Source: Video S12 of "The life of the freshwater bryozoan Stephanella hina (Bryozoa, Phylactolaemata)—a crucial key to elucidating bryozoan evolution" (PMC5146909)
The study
The authors collected live colonies of Stephanella hina, mainly on wooden substrates, from ponds in and near Tsukuba, Japan, and filmed them in the laboratory to document their colony form and behaviour. A colony consists of connected individuals called zooids. Each can extend a crown of tentacles, the lophophore, for filter-feeding, and can withdraw it with retractor muscles. A transparent outer layer, the ectocyst, surrounds the zooids.

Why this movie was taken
It is part of the observations on how zooids respond to disturbance. The dish holding a colony is shaken vigorously by the experimenters, so that the water flow around the animals changes rapidly. It is a single colour view of living, unstained, untreated animals through a Nikon SMZ 1500 stereomicroscope with a Nikon J1 camera; there are no markers and the colours are natural. No clock or scale bar is visible in the first and last frames, and the frame interval and scale are not stated.

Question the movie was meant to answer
How do the zooids of a colony behave when the water around them moves rapidly?

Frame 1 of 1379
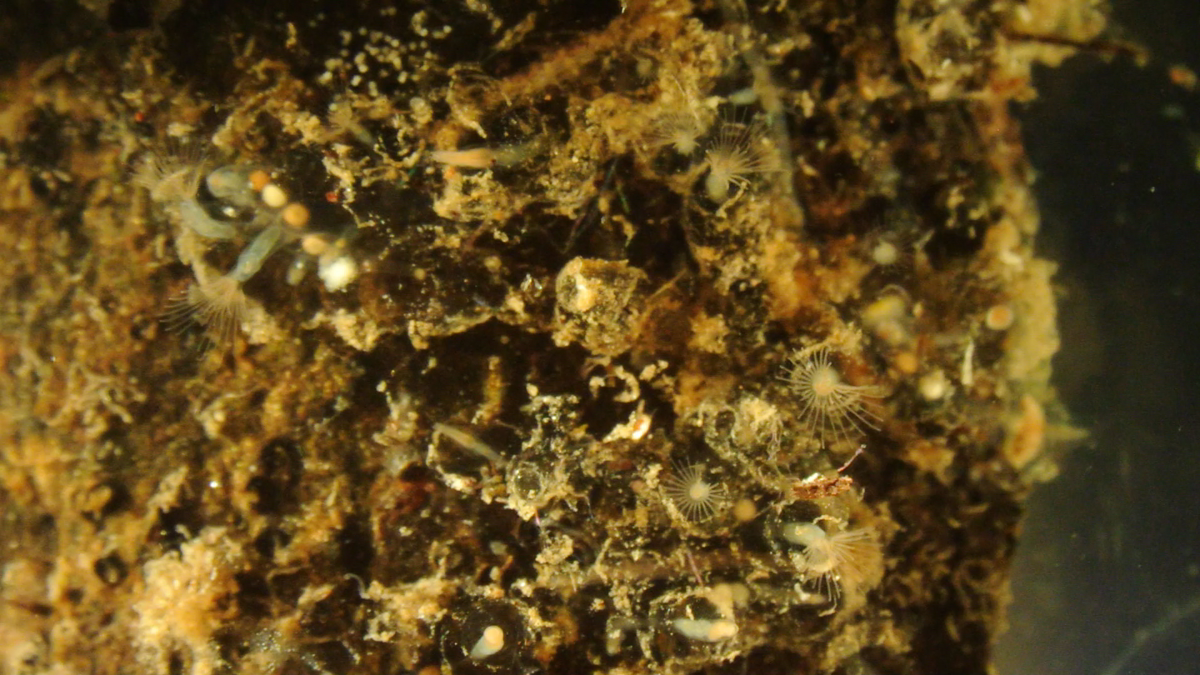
The zooids of this *Stephanella hina* colony are feeding or poised to feed on their wooden substrate: about half a dozen or more hold their lophophores open, with tentacles fanned into the water. Those facing us show tentacles radiating around a pale centre, while those near the colony's far side, away from the wood's edge, lean over on elongated, translucent bodies. A few zooids are not open. The slender one in the close-up ends in a pale orange taper, probably its tentacles folded into a bundle ahead of a translucent body, as in a withdrawn or re-emerging zooid. A short tapered projection past the wood's edge may be another, and two compact pale bodies show no crown.

In phylactolaemates generally, cilia on the tentacles drive water through the crown and direct food to the mouth, which opens into a U-shaped gut. Body-wall muscles, mainly the circular ones, squeeze the fluid-filled coelom to push the lophophore out, and retractor muscles pull it back (PMC7317743). A small ganglion lies near the mouth. An open crown thus gathers food but exposes soft tissue.

Shaking will test whether fast water movement alone triggers this withdrawal, or whether zooids tolerate it, and whether neighbours respond together. The spread tentacles suggest a largely undisturbed starting state, though closed zooids could mean a recent disturbance, and a single frame cannot show ciliary beating or feeding itself.

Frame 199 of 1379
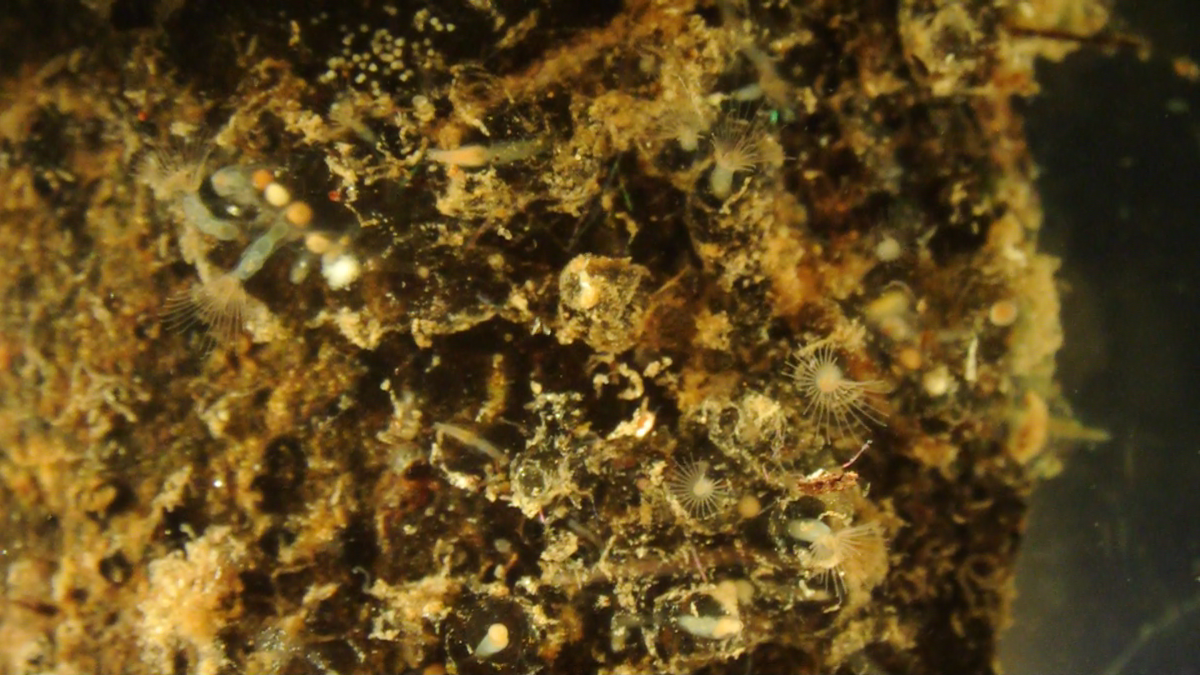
The colony is quiet, and one withdrawn zooid is slowly coming back out while its neighbours hold their crowns open. The zooid at the wood's edge pushes its closed, tapered bundle steadily farther into the water, so the part showing past the edge grows by something like two fifths. The slender zooid's pale orange bundle also creeps forward a little, still shut. Slow advance of a closed bundle is what coelomic pressure working against a relaxing retractor would produce, and it begins in nearly still water, so it does not need flow as a trigger.

The open crowns stay spread, including the three nearest the wood's edge and the leaning pair on the far side. Even the lopsided fan of one crown keeps its shape, and none collapses and re-opens in the moments sampled, though a brief flick between them could be missed.

The wood and all its zooids make one small, brief shift together, which is movement of the dish or the view rather than muscle action by the animals. Otherwise they are still, so this is essentially the baseline before vigorous shaking.

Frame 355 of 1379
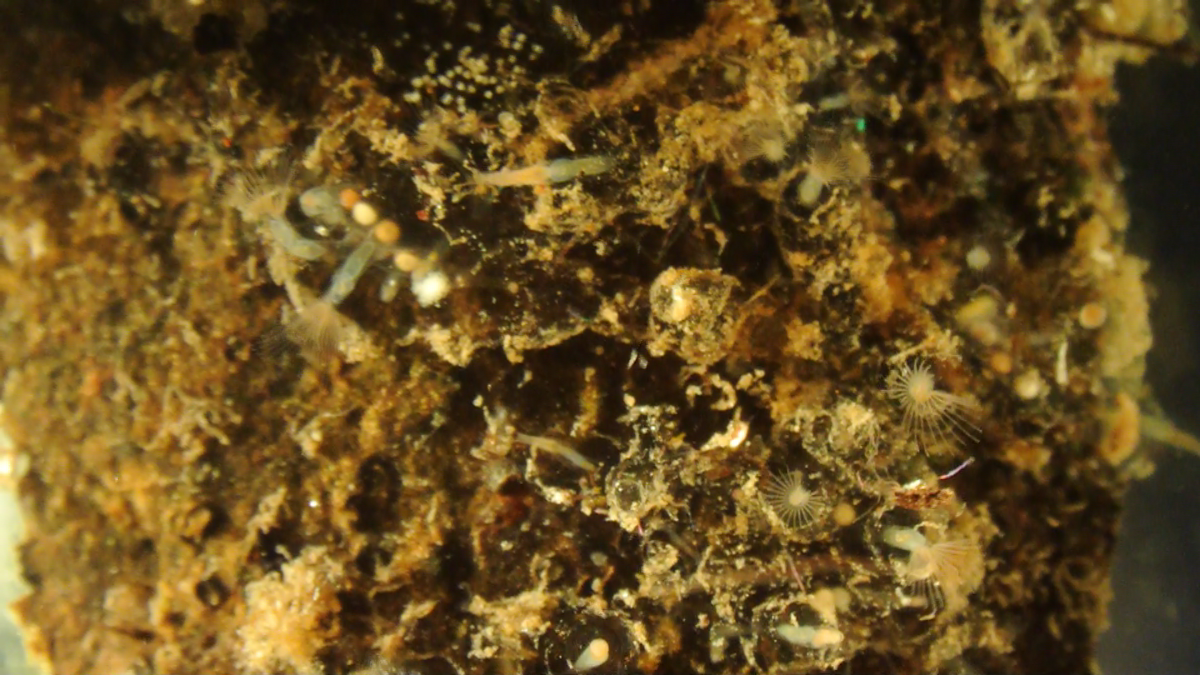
Zooids continue to emerge as the first jolts reach them, and none of the open ones retracts, so movement at this level is below the withdrawal threshold. The slender zooid slides forward: its pale orange bundle, still closed, reaches farther out and more translucent body follows behind it. The zooid at the wood's edge lengthens too, and a pale body becomes visible behind its tapered bundle. Coelomic pressure is probably still driving the lophophores outward with the retractors relaxing, and the jolts do not reverse this.

The wood and all its zooids travel together farther than before, smearing briefly in mid-interval, so shaking has probably begun. The open crowns yield to it. The stalked crown farther from the edge narrows during one jolt and spreads again, the lopsided crown keeps its swept fan, its round neighbour still radiates evenly, and the leaning pair on the far side remain extended.

Retractor contraction would pull a whole crown down into its body, and no crown shows that. Flow may be a weaker trigger than direct touch, or these jolts may simply be too gentle; these frames cannot separate the two.

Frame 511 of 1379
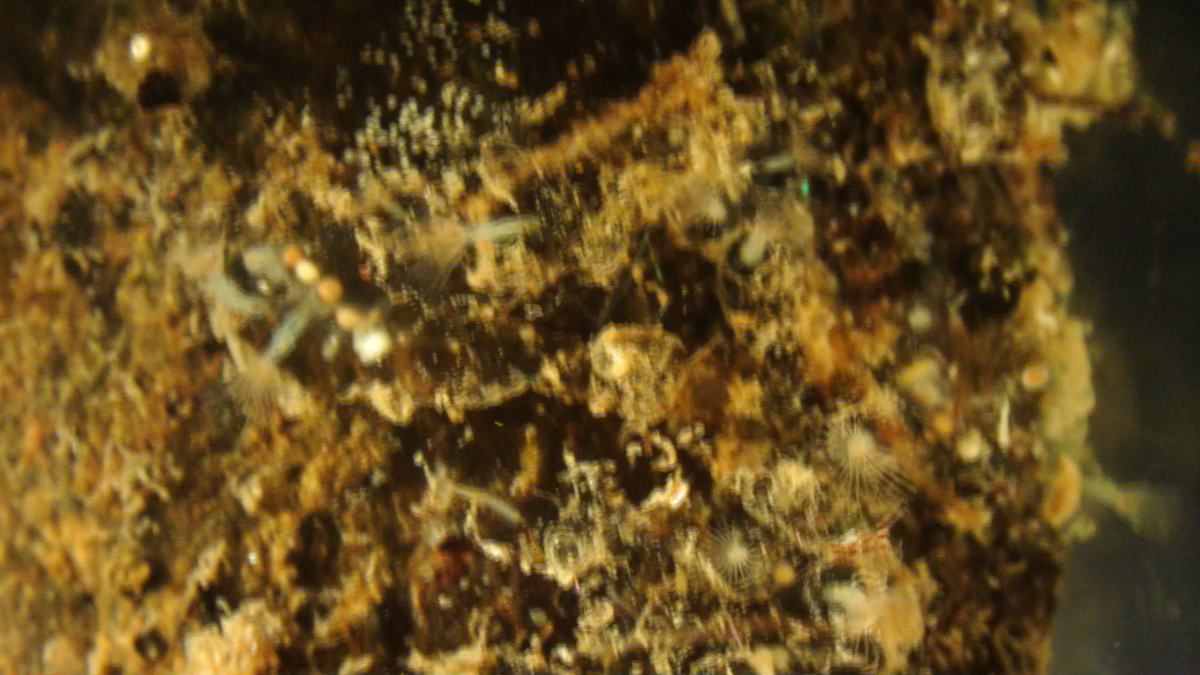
Far from withdrawing, two zooids complete their emergence and open their lophophores while the substrate is moving. The slender zooid first holds its pale orange bundle straight out, fully clear of its translucent body. The bundle then loosens, splits into separate tentacles and becomes a wide fan. The zooid at the wood's edge does the same at almost the same time, its tapered tip parting into splayed tentacles on a now longer stalk. The tentacles probably spread under their own muscles and coelomic pressure once the bundle is clear of the ectocyst. Water movement may swing the fans, but each widens from a bundle that had stayed closed through earlier jolts.

A second slender zooid, nearer the round crown, remains a closed bundle, so emergence is not synchronous across the colony. Its timing is probably set by when each zooid last withdrew.

The crowns that were already open stay out. The lopsided crown and its round neighbour near the wood's edge still radiate, and the stalked crown farther from them keeps its tentacles splayed as the motion smears first along one direction, then across it. Bending there is probably passive yielding to flow. Opening an exposed crown during this motion suggests that it remains below the retraction threshold.

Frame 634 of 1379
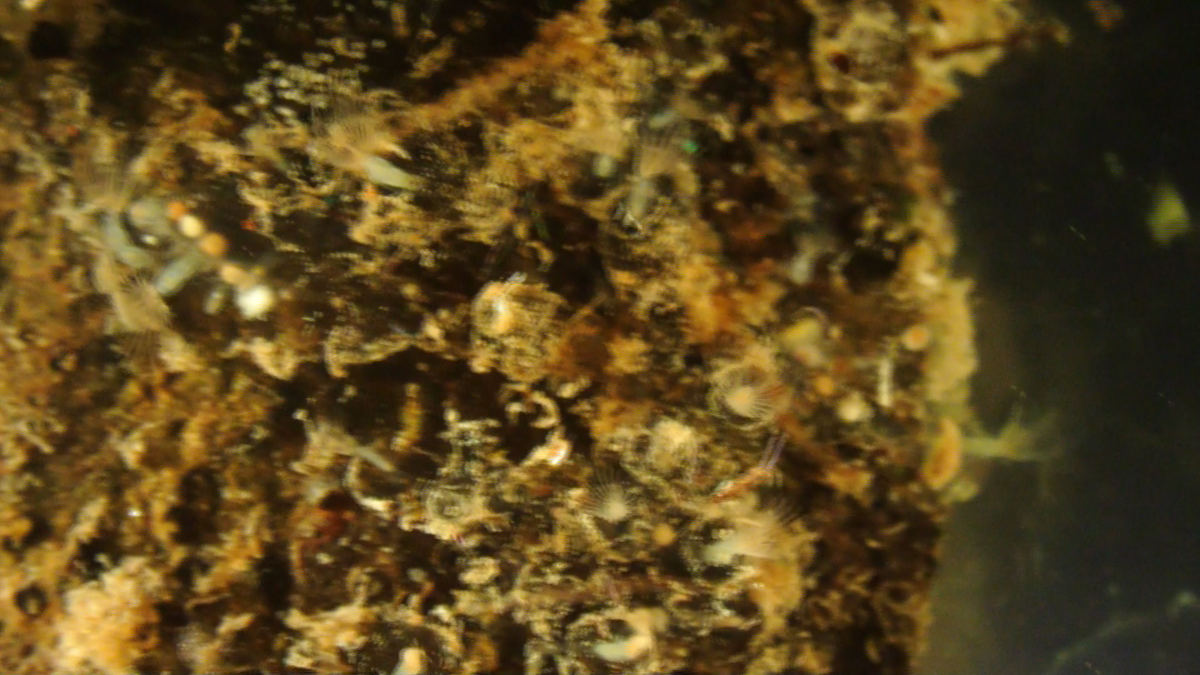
The zooids ride out the shaking with their lophophores extended, bending with the water instead of withdrawing. The newly opened slender zooid shows this best: its tentacles trail to one side of its body, swing to the opposite side, bunch together, then spread again, while its translucent body tilts back and forth without lasting shortening. It never returns to the tight, tapered bundle it had before opening, so this narrowing and widening is drag on tentacles that are now fully out. The zooid projecting past the wood's edge likewise keeps its splayed crown, which flicks from side to side.

The second slender zooid is still emerging. Its narrow bundle pushes forward and, by the end, begins to loosen at the tip.

Near the wood's edge, the lopsided crown goes from radiating to swept over, and the leaning zooids' crowns also change direction yet stay out. Such reversals suggest passive drag on flexible tentacles and soft bodies, with coelomic pressure probably keeping the crowns everted. Yielding would reduce the load on each crown and leave it ready to feed, although feeding during the shaking cannot be seen. The substrate now moves more continuously than before and still evokes no visible retraction, weakening the idea that the earlier motion was merely too gentle.

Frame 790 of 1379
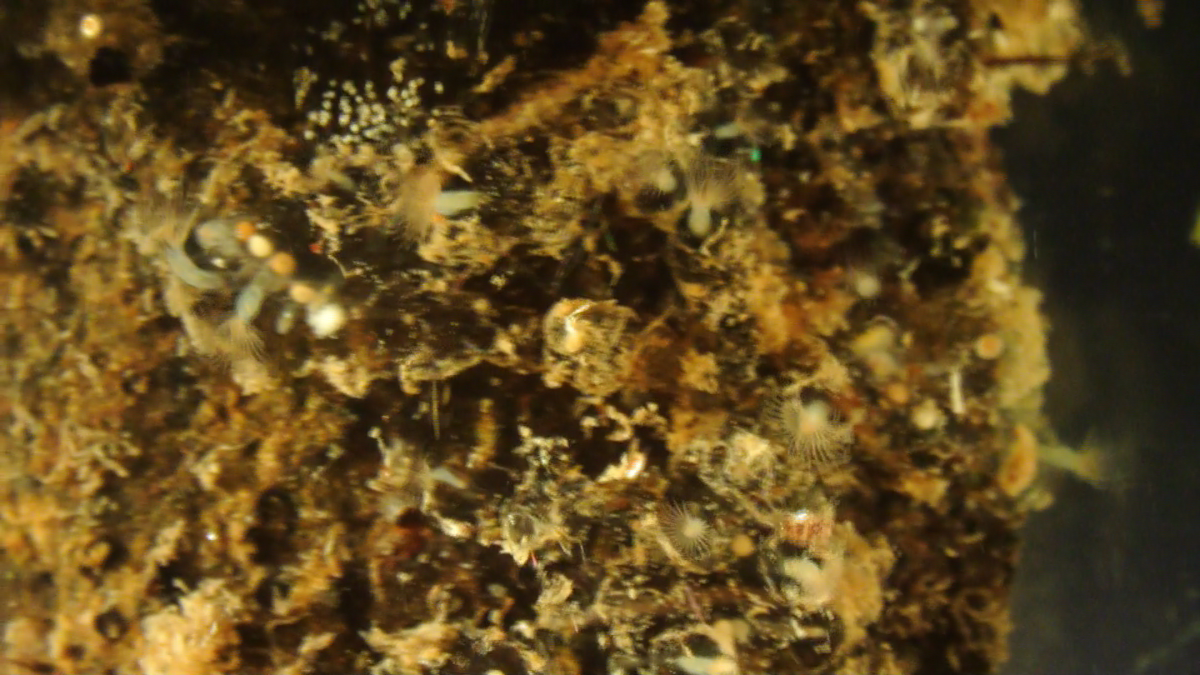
The zooids come through another bout of strong motion with their lophophores still extended, and a third late emerger opens during it. The second slender zooid, a loosening bundle at the start, spreads into a fan, which is plain when the motion pauses in mid-interval. Its emergence, like the earlier ones, is not stopped by the shaking.

In that pause the crowns regain their spread as soon as the drag eases. The lopsided crown near the wood's edge, swept and smeared at the start, fans out and then radiates around its pale centre, while its smaller round neighbour keeps an even ring. The zooid projecting past the edge has only its tentacles deflected, and the far-side zooids' crowns swing and trail but remain out on long bodies.

This quick return fits elastic recoil of flexible tentacles held out by coelomic pressure, since re-eversion after withdrawal would first show a closed bundle emerging, as it did in the slender zooids. Brief retractions during the blur remain possible but would have to be undone faster than any emergence seen here. Repeated motion brings no visible colony-wide withdrawal, so sensitisation is unlikely; habituation cannot be judged, because I saw no initial response to fade.

A reddish fragment with a fine thread, probably loose debris, tumbles with the water beside the edge zooids, and could touch their crowns.

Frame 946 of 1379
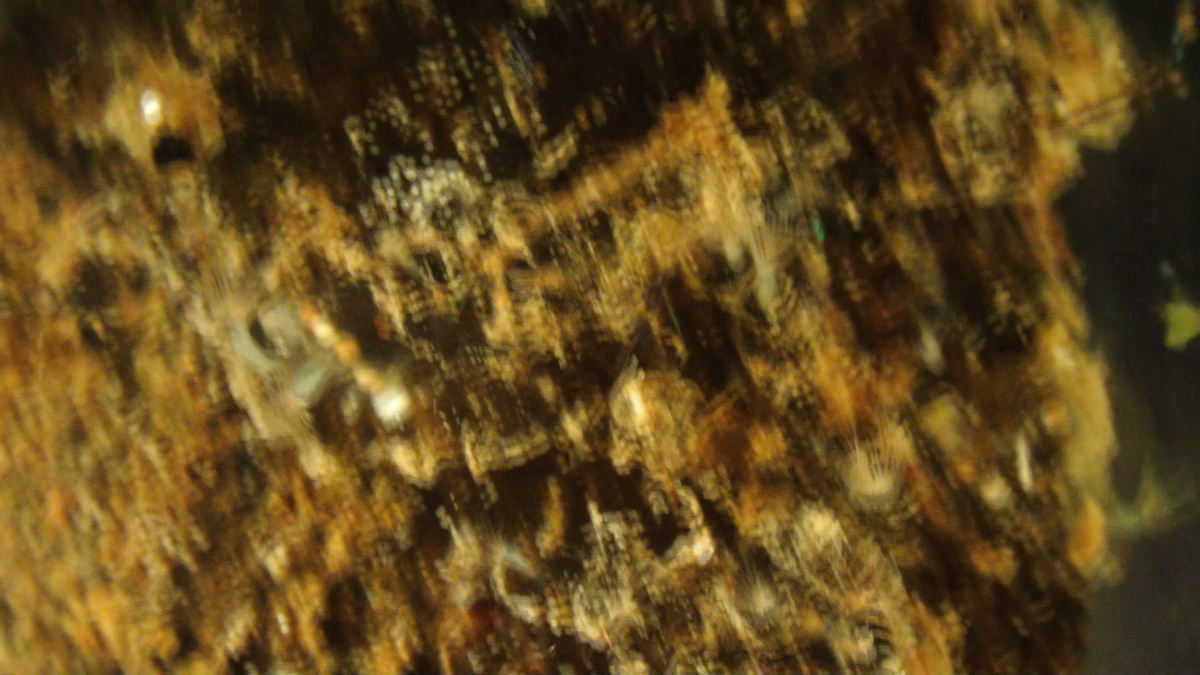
The first withdrawals now happen, one zooid at a time, as the shaking becomes more violent. The slender zooid has a broad tentacle fan beyond its translucent body. Just after the fastest stroke so far, the fan is lost within a few frames, and what remains is a short, tapered orange bundle lying back where the body had been. The bundle keeps that shape and place through the pause and strokes that follow, whereas drag had only swung this crown. This is retraction by the retractor muscles, with the tentacles folded inside the tube, and it takes a few frames where emergence had taken hundreds.

Later a second zooid follows: the one beside the reddish fragment near the wood's edge goes from a bent-over, open crown to a compact, crownless body inside its ectocyst. The fragment is tumbling right beside it and lies over its opening soon after, so touch may have been the trigger there. No such object is visible at the slender zooid.

Other zooids stay out. The stalked crown farther up the wood fans out and swings, the lopsided crown bends over and spreads again, and the zooid projecting past the edge stays extended. The two withdrawals are separated in time and place, with no visible spread through the colony, so each zooid probably responds to its own stimulus.

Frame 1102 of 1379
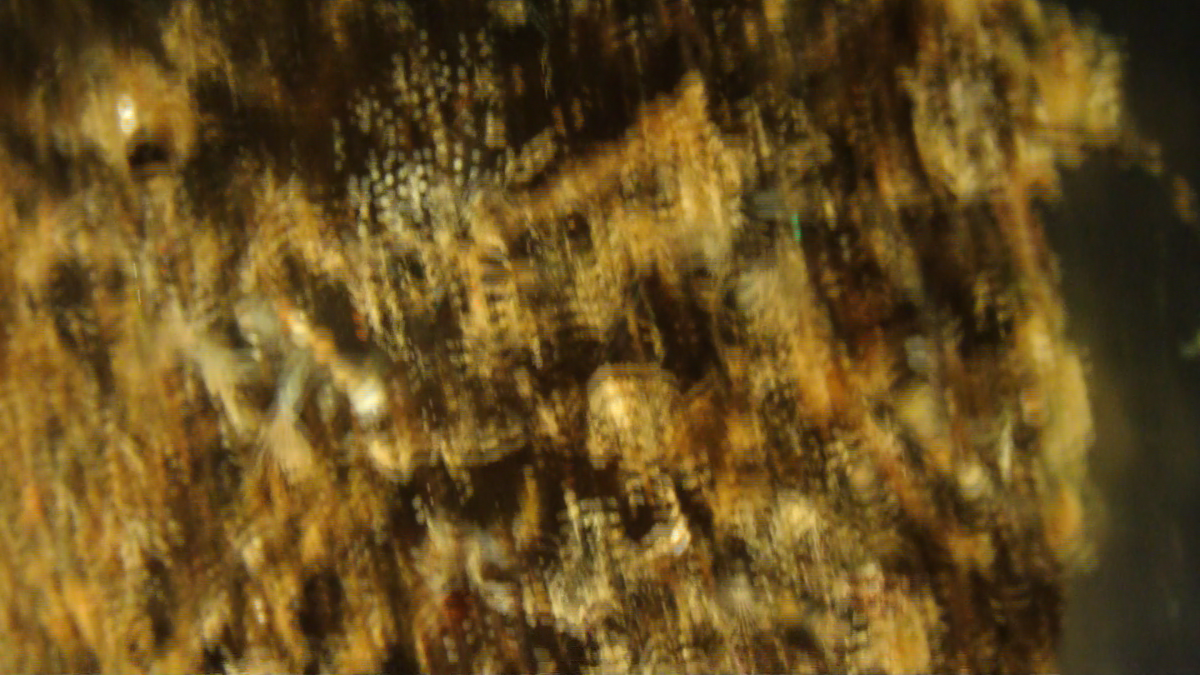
Under the most sustained shaking so far, two more zooids withdraw, and they do so at the same moment. The lopsided crown near the wood's edge is trailing its tentacles from an extended body and, within about three frames, is gone. In its place is a smooth, round, pale tip seen end-on inside the ring of its ectocyst. The zooid projecting past the edge loses its stalk and splayed crown in the same few frames. A loose green particle passes over that projecting crown just before it vanishes, so touch may have triggered that zooid. The simultaneous response of the lopsided one could reflect the same violent stroke or a signal between them; these frames cannot separate those.

When the motion pauses, both are still withdrawn, as are the slender zooid, which keeps its closed orange bundle, and the zooid beside the reddish fragment. Withdrawal therefore outlasts the stroke that set it off.

Many neighbours nevertheless stay out. The leaning zooids on the far side curl over, trail their fans, and curl over again, with bodies still long; the stalked crown farther up the wood changes from streaming to rounded; and the round crown between withdrawn neighbours still radiates in the pause. Such repeated reversals fit passive drag on flexible tissue held out by coelomic pressure. The same bout of shaking thus drives opposite responses in zooids close together.

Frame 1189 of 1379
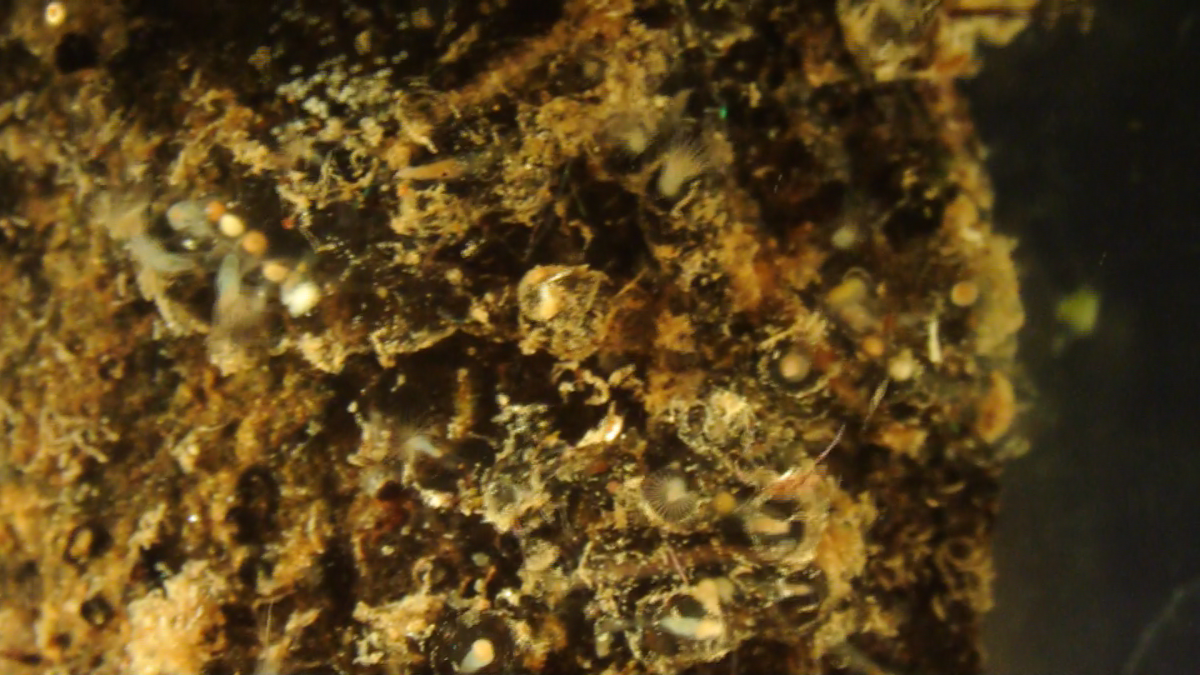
Most remaining zooids still meet the shaking with passive bending, but one more probably withdraws as the strokes reach their fastest. A small zooid just beyond the stalked crown farther up the wood has a pale body ending in a tan crown. Across the hardest stroke the crown disappears and the body becomes a short, opaque, tan wedge that stays that way. It is out of focus, so I am less sure of this one. The four zooids that withdrew earlier remain in: the lopsided one is still a smooth round tip within its ectocyst, and the projecting one is still absent from the edge.

The slender zooid's orange bundle remains closed, yet its tip has crept forward since it withdrew, so slow re-emergence can proceed even under strong shaking.

The others keep their lophophores out each time the image sharpens. The leaning pair on the far side trails both fans as open bells on long, translucent bodies, curls over during the next surge, then trails them again. The stalked crown goes from bent over to rounded, then streams as a loose fan. By the end, the round crown near the wood's edge radiates around its pale centre. Coelomic pressure probably still holds these everted, so their tolerance has not visibly given way. A green particle drifting along the wood's edge shows the water still moving relative to the colony.

